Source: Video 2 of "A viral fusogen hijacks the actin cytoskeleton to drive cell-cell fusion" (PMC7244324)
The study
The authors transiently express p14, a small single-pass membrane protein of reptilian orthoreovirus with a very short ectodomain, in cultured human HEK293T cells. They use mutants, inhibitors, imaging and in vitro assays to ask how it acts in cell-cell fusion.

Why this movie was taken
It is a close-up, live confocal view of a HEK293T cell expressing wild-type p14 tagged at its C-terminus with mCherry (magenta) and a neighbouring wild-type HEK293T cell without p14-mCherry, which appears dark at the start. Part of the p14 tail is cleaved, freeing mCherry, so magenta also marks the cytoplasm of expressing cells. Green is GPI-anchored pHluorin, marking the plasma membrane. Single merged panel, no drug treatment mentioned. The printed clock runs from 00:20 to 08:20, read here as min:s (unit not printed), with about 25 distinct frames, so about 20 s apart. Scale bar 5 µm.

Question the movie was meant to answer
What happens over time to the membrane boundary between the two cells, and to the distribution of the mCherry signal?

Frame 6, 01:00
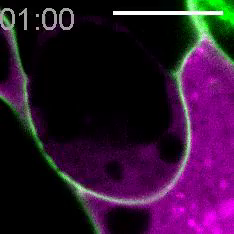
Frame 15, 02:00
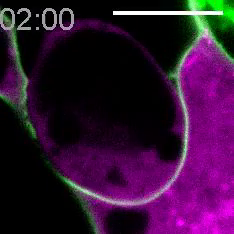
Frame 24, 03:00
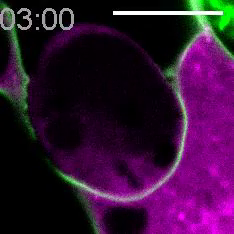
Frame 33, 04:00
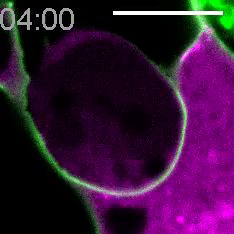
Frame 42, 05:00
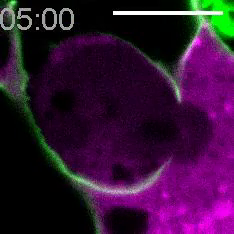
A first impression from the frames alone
The probable nucleus docks against the contact before the opening forms there, then immediately enters the gap. Seen: at 01:20-01:40 a strip of mCherry-filled cytosol separates the oval from the contact on the expressing-cell side. The strip narrows to a small wedge by 02:20-02:40 and is not resolvable by about 03:20. The boundary dims (04:20) and opens (04:40) along this same stretch, with the oval already bulging through in the first open frame. The notes treat herniation as a consequence of opening, but the close apposition comes more than a minute earlier. Inference: the nucleus could strain or push the contact, choose where a small pore widens, or simply move into a site already weakened. Focus drift and nuclear filling with mCherry could make the strip look lost.

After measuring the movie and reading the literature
Nucleus nears the contact before it opens wide
In the one pair of fusing cells filmed, the fluid layer between the neighbour's probable nucleus and part of the shared membrane thins over about two minutes, after the cells have begun to exchange contents, and a dim round body like that nucleus is already through when the wide opening is first seen; whether the nucleus plays any part in the opening is untested.

No test of cause was possible: there is one event, one plane and no nuclear label, and the one test of place that could be run gave no support.

The movie shows a dark wild-type cell beside a cell making p14-mCherry. The first reader saw the neighbour's probable nucleus come up to the contact before the contact opened there, and asked whether it pushes on or selects the opening.

The description holds in part, in 1 of 1 event. At the upper and middle part of the later gap, a layer of mCherry-filled cytosol about 1 um thick by the movie's bar at 01:00 thins to about 0.4 um by 03:40-04:20, against a blur floor near 0.2 um. This is 3 of 5 ten-degree bins; in the other two, where a dark vesicle lay early, one is unchanged and one widens. Some signal remains, so 'close' is shown but 'docked' is not. At 04:20 green over most of this stretch falls by 27-30%, and at 04:40 a 38-degree gap appears with a dim round body already through it. 'Nucleus' is inferred from slow filling, shape and nucleolus-like spots.

Several results weaken a causal reading. mCherry entered by 00:40, so a small pore existed about four minutes before the wide gap; the nucleus could at most affect widening. Thinning is not special to the opening: the contact above it and the left margin thin too, and the section shortens. In the last 40 s before opening the nuclear edge recedes slightly while the contact moves inward, the opposite of an outward push. In a rough test the opening was no more apposed than a random stretch at three of three times. A change of slice remains possible.

The most likely account is that the nucleus follows: it lies near the contact as the cell changes shape and passes through when the pore widens. A push keeps a low probability; volumes, a nuclear label and many pairs would decide.

The authors show the start and end of this event in Figure 5-supplement 2a, labelled cytoplasm mixing and pore expansion, without the interval between and, as far as I found, without comment on the nucleus. Its scale bar disagrees with the movie's by roughly 1.6-1.7 fold, so distances are uncertain. Nearest known is the absorption of the nucleus after myoblast fusion; p14 pore expansion is known to be a separate, later stage. What is left as new is only the timing in this one pair.

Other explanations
1. Nucleus pushes on or strains a contact that already has a pore and helps widen it (about 10%). For: order in time; body convex toward the expressing cell in the first open frame. Against: residual signal remains; the nuclear edge recedes from 220 to 260 s and the contact moves inward, not outward; location test without support at 3 of 3 times; 2 of 5 gap bins never thinned.
2. Change of focus or slice makes the strip look lost (about 25%). For: several margins change together, the nucleus fills, vesicles appear; the section shortens. Against: signal falls after nuclear level and blur are removed, and the contact stays sharp until opening. The expressing cell dims only modestly, 133 to 123 from 60 to 260 s. A single plane cannot exclude it.
3. Opening already under way out of plane, drawing the nucleus in (about 5%). For: green dims 27-30% one image before the gap. Against: no clear dark body on the expressing side before 280 s.
First pore site: first dye, scaled to the 01:20 level, is mostly higher at 20-80 deg (about 0.25-0.45) than at -40 to 20 deg (about 0.1-0.24), but one point at -10 deg reaches 0.42 and those near 10-30 deg rest on little signal. This hints, no more, that the first pore was not at the gap centre (8 deg).

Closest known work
Nearest: PMC4256407 (opened), Drosophila myoblast live imaging: the nucleus is absorbed into the myotube after overt fusion. Same: nucleus enters soon after opening. Differs: no measured approach of the nucleus before opening in the passages read.
PMC2646142 (opened), p14 and other FAST proteins: pore formation separated from slow pore expansion; lists vesiculation, tension, fusogen and actin as possible drivers. Same: p14, late expansion. Differs: no role for nuclear position in the passages read.
PMC6614026 (opened): fusion through a slit smaller than the nucleus lets cytoplasm mix while nuclei stay apart. Same: opening size limits nuclear passage. Differs: engineered slit.
PMC7244324 (opened): source paper, same event.
Not opened, titles and abstract openings only: PMC4464655, PMC5612239, PMC4723337.
Left as new: only the timing, in 1 event, of nuclear approach after content mixing and before wide opening. Ten searches found no paper reporting it; they cover openly licensed titles and abstracts only.

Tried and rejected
Repeated frames: 25 distinct images only. Drift: about 2 px before opening, against a 14 px loss of gap at 0 to 10 deg. Blur: frame-1 template as floor; thinning survives in 3 of 5 gap bins, zero distance does not. Specificity: left margin and contact outside the first gap also thin, so movement aimed at the opening is not supported. Location: no enrichment of apposed arc at the opening at 220, 240 or 260 s. Nuclear and left-edge fits failed in several frames (None) and are not used there. Dye entry seems to pause at about 100-220 s (whole-section mean 27.3 at 100 s, 22.5 at 140 s, 25.7 at 220 s); a small or closed first pore, bleaching and slice change could not be told apart. Video 1 cannot test it. Nuclear label, volumes, more pairs: not available.

